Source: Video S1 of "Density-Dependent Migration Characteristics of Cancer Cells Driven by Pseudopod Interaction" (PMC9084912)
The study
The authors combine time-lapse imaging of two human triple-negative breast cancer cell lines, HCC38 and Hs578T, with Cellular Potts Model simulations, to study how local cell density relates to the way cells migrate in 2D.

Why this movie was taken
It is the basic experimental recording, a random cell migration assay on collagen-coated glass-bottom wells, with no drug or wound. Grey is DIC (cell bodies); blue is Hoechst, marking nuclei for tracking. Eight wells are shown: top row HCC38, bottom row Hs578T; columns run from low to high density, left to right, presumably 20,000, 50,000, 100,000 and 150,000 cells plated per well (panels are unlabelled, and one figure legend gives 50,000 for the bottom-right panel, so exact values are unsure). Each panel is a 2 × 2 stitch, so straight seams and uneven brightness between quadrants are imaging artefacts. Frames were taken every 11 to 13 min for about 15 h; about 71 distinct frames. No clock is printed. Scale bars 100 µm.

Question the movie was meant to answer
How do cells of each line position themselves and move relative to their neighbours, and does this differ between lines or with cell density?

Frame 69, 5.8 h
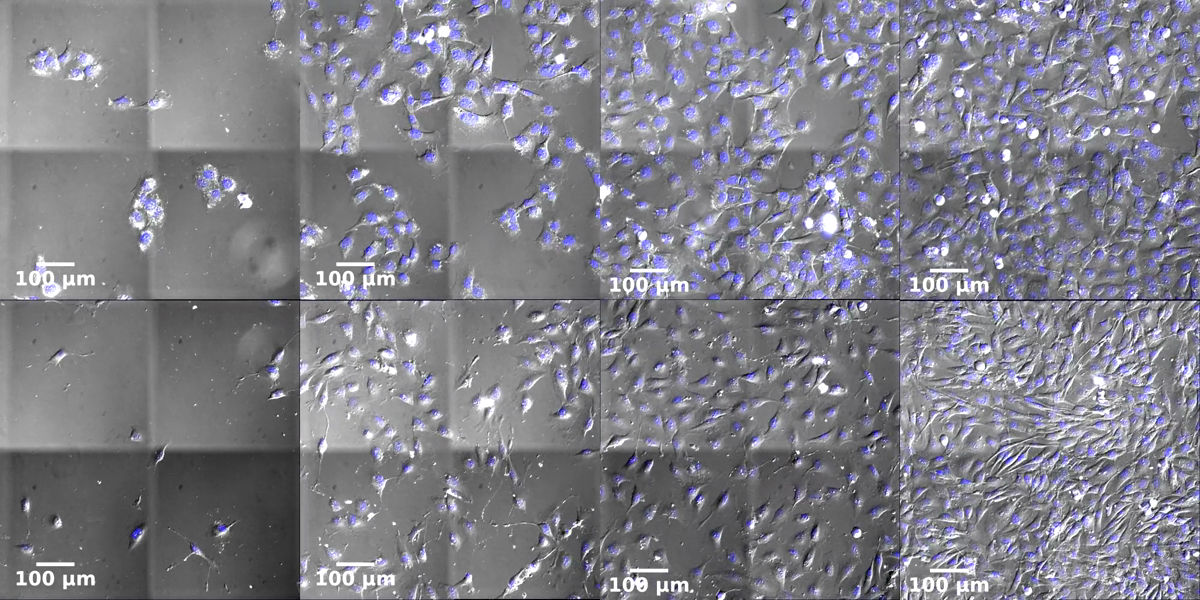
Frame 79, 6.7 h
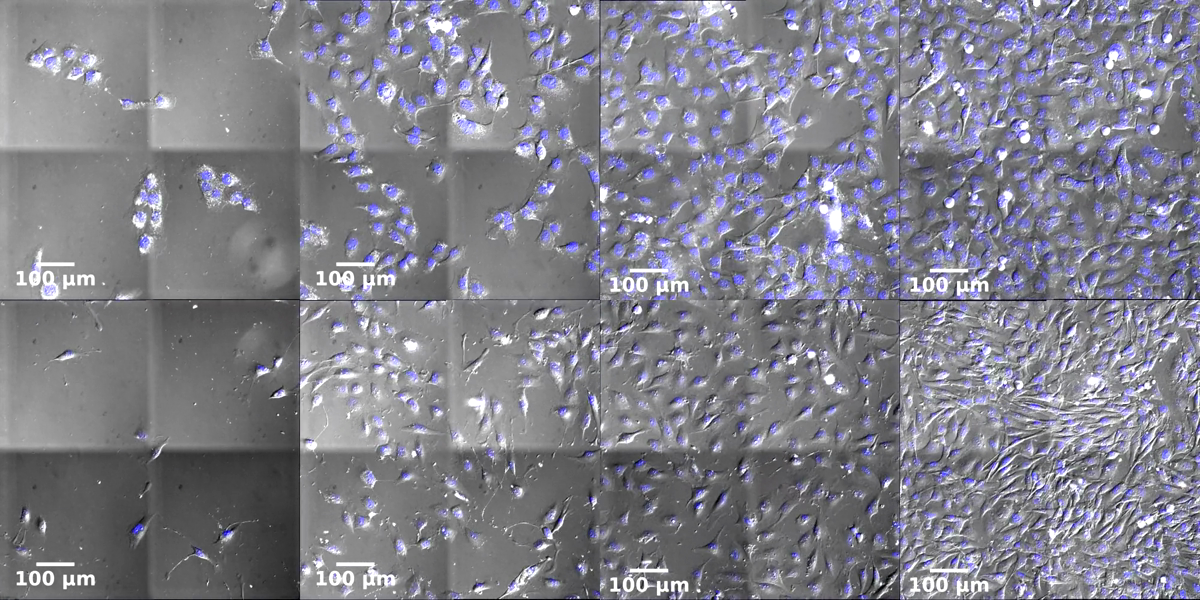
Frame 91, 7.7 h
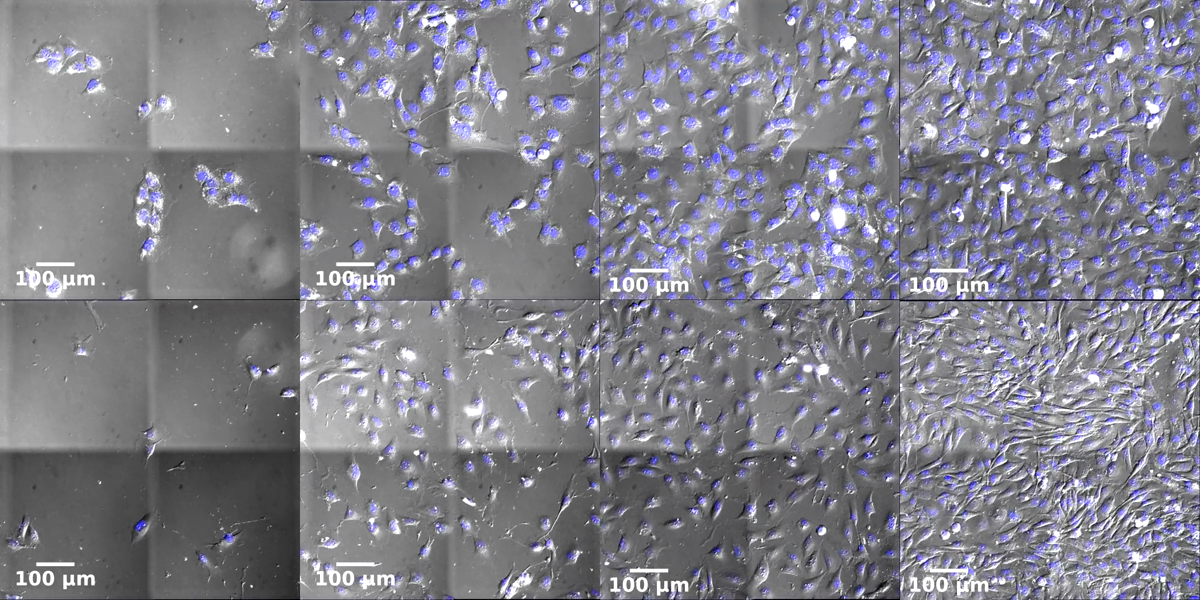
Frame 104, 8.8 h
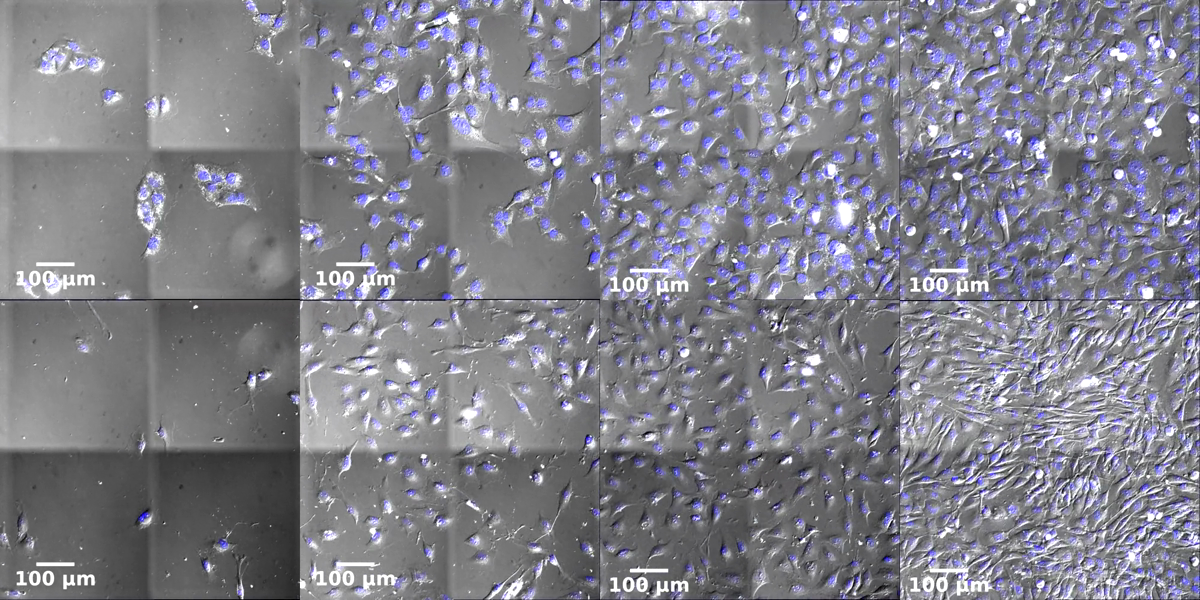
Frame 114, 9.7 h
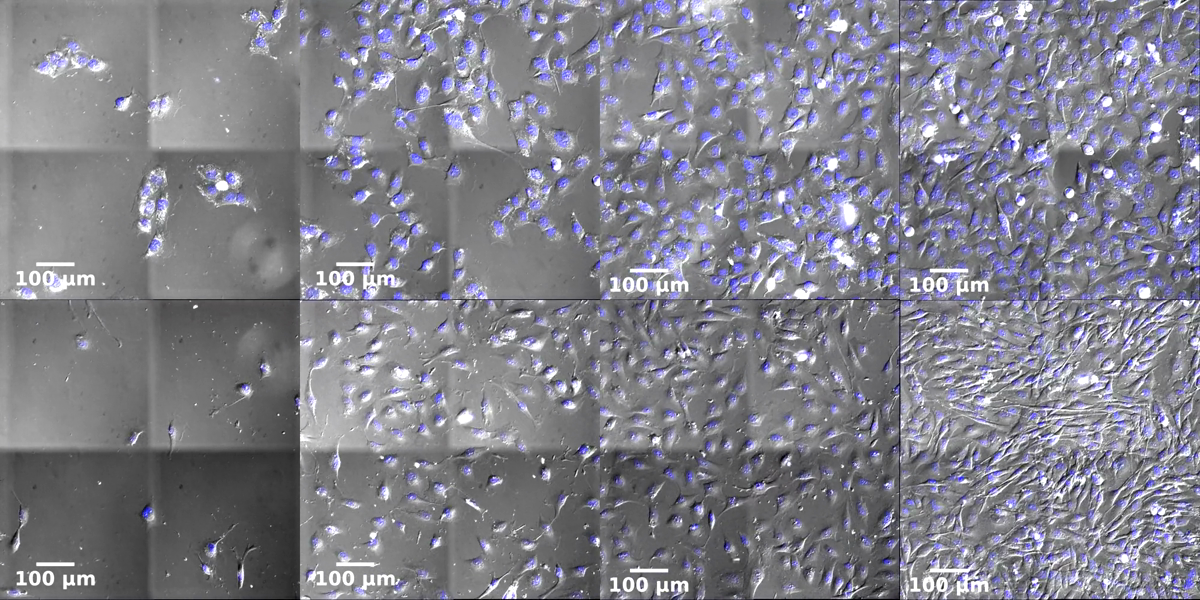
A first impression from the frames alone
A piece of Hs578T cytoplasm without detectable nucleus travels about 300 µm, faster than nucleated neighbours. Seen: a fragment with no Hoechst signal becomes distinct by 5.8 h, elongates and covers roughly 300 µm by about 9.3 h, several times farther per hour than nearby nucleated cells. Known: enucleated cells and cytoplasts can crawl on flat surfaces (PMC7500557), so motility without a nucleus is not itself new. What seems unusual is spontaneous production in an undisturbed assay and higher speed than whole cells. Inference: losing the bulky nucleus and rear adhesions may leave a self-polarized lamellipodial unit. Passive drift, pulling by an unseen thread, or a nucleus too weakly stained are alternatives. Such pieces could also be lost by nucleus-only tracking.

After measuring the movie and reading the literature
One cancer cell fragment crawls without detectable nucleus
In one instance, in an undisturbed culture of human breast cancer cells, the tip of a thin cell process appears to break off and, with no detectable nucleus, crawls about 300 µm in 3.4 hours, faster than all eleven nearby nuclei tracked over the same time.

This is one event, and the decisive tests (raw Hoechst, actin and membrane markers, one-minute imaging, replicate wells) could not be run. The movement is confirmed; its cause is untested.

Hs578T cells at low density put out very thin processes. In the sparsest well a bulb sits at the end of one in frames 50-60, lies beyond it by 62, and is a free spindle from frame 70 while the thread breaks into beads. A neighbouring cell's edge is close, so the parent is likely, not certain.

From frame 70 to 110 the piece covers 308 µm net in 3.4 h, 95 µm/h. Eleven of eleven nuclei tracked in that window were slower, at 16-41 µm/h, and none of 580 overlapping nuclear windows exceeded 191 µm. The paper's Hs578T well means are about 11-25 µm/h. The speed gap does not last: just after release and after frame 117 the piece moves at 43-57 µm/h, near the fastest neighbour.

It forks, turns and stretches a tail while surface specks stay fixed and no leading tether is visible. Blue signal is zero in 19 of 26 frames. Five frames exceed the 95th percentile of empty boxes but none their maximum, and all lie at least threefold below the weakest detected nucleus. The body is about a third of a whole cell's area. A faint or masked nucleus is unlikely, not excluded: another moving body in the second well lacked blue for a time and then showed it.

After touching a nucleated cell at 117-132, a similar piece leaves and meets another cell near the end. That continuity, hence the 7.7 h lifetime, is inferred.

Shedding alone does not give crawling. Of four shed or detached pieces noted in this well, one crawled. All three other automatic hits in five panels were rejected. So the first reader's idea, that losing nucleus and rear adhesions makes a fast unit, is compatible with the data but unproven, and enucleated amoebae show no speed gain. An already polarised tip or small size are equal alternatives.

The source paper neither reports nor plots it in any main figure or in Figs S1-S6. Crawling fragments are known from drug-treated keratocytes, and faster cytoplasts from lung neutrophils. What remains is a single spontaneous case in an untreated carcinoma line. The limited search of open papers found no match. It merits counting in raw sparse-well data.

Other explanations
Drifting debris, about 3%: it forks, turns and stretches a tail while specks are fixed; no floating particle was tracked for comparison.
Pulled by a thin thread or another cell, about 7%: no visible tether in front, tail points backwards; a sub-resolution fibre cannot be excluded, and a superficially similar moving piece in the second well proved to be the end of a visible thread.
Small whole cell with weak or masked nucleus, about 10%: a moving body in the second Hs578T well showed no blue for about 10 distinct images and then weak blue; weak blue above the empty 95th percentile occurs in 5 of 26 fragment frames. Against: all stay below the empty maximum and at least threefold below the weakest detected nucleus, little saturation, about a third of cell area, birth observed. The nuclear reference was selected by blue threshold, so faint nuclei are under-represented. A micronucleus is not excluded.
Shed from the adjacent nucleated cell at (140,235) instead, about 15%: still a shed fragment.
Identity swap at the contact, frames 117-132, about 20%: affects only the later half.

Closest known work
Nearest in kind, PMC5206284 (opened): staurosporine-made keratocyte lamellipodial fragments crawl alone without a cell body. Same: detached front piece crawls on flat surface. Differs: drug-made, fish keratocytes.
Nearest for speed, PMC13419584 (opened, a check, preprint): lung neutrophil cytoplasts arise in the animal and move 1.2-fold faster and 1.5-fold more persistently than nucleated cells. Differs: leukocyte, capillaries, nucleus lost rather than tip shed.
PMC7500557 (opened): mass-enucleated REF52 and HT1080; cites 2D migration as weakly affected by enucleation; measures mechanics.
PMC6841717 (opened): enucleated amoebae show no significant speed difference; describes Graham 2018 cytoplasts as migrating like intact cells. Argues against a general speed gain from losing the nucleus.
PMC12376581 (opened by keyword): tumour cells shed nucleus-free pieces under capillary shear; crawling not found in passages read.
PMC10723291 (opened): enucleate patch leads a gonad branch in worm Rac-pathway mutants.
PMC4552846 (abstract only): needle-cut Dictyostelium fragments bleb.
Left as new: one untreated, unsheared carcinoma cell process tip that detaches and crawls hundreds of micrometres.

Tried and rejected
Stage drift (at most 0.9 px); repeated file frames (only 71 distinct images used). Automatic search for Hoechst-free movers recovered this fragment in 2 track segments but missed parts of its path, so absence elsewhere is weak evidence. My earlier description of its other hits was wrong; checked now: frames 2-22 is a curved process, not a moving piece; frames 22-42 is a moving bead or tip on a visible thread, not free; frames 157-176 is a stationary Hoechst-free spindle mislinked to another object. A further moving body later showed weak blue and was rejected. Detached tip of another process (127-140) did not crawl away. The densest Hs578T panel and two denser HCC38 panels were not searched.

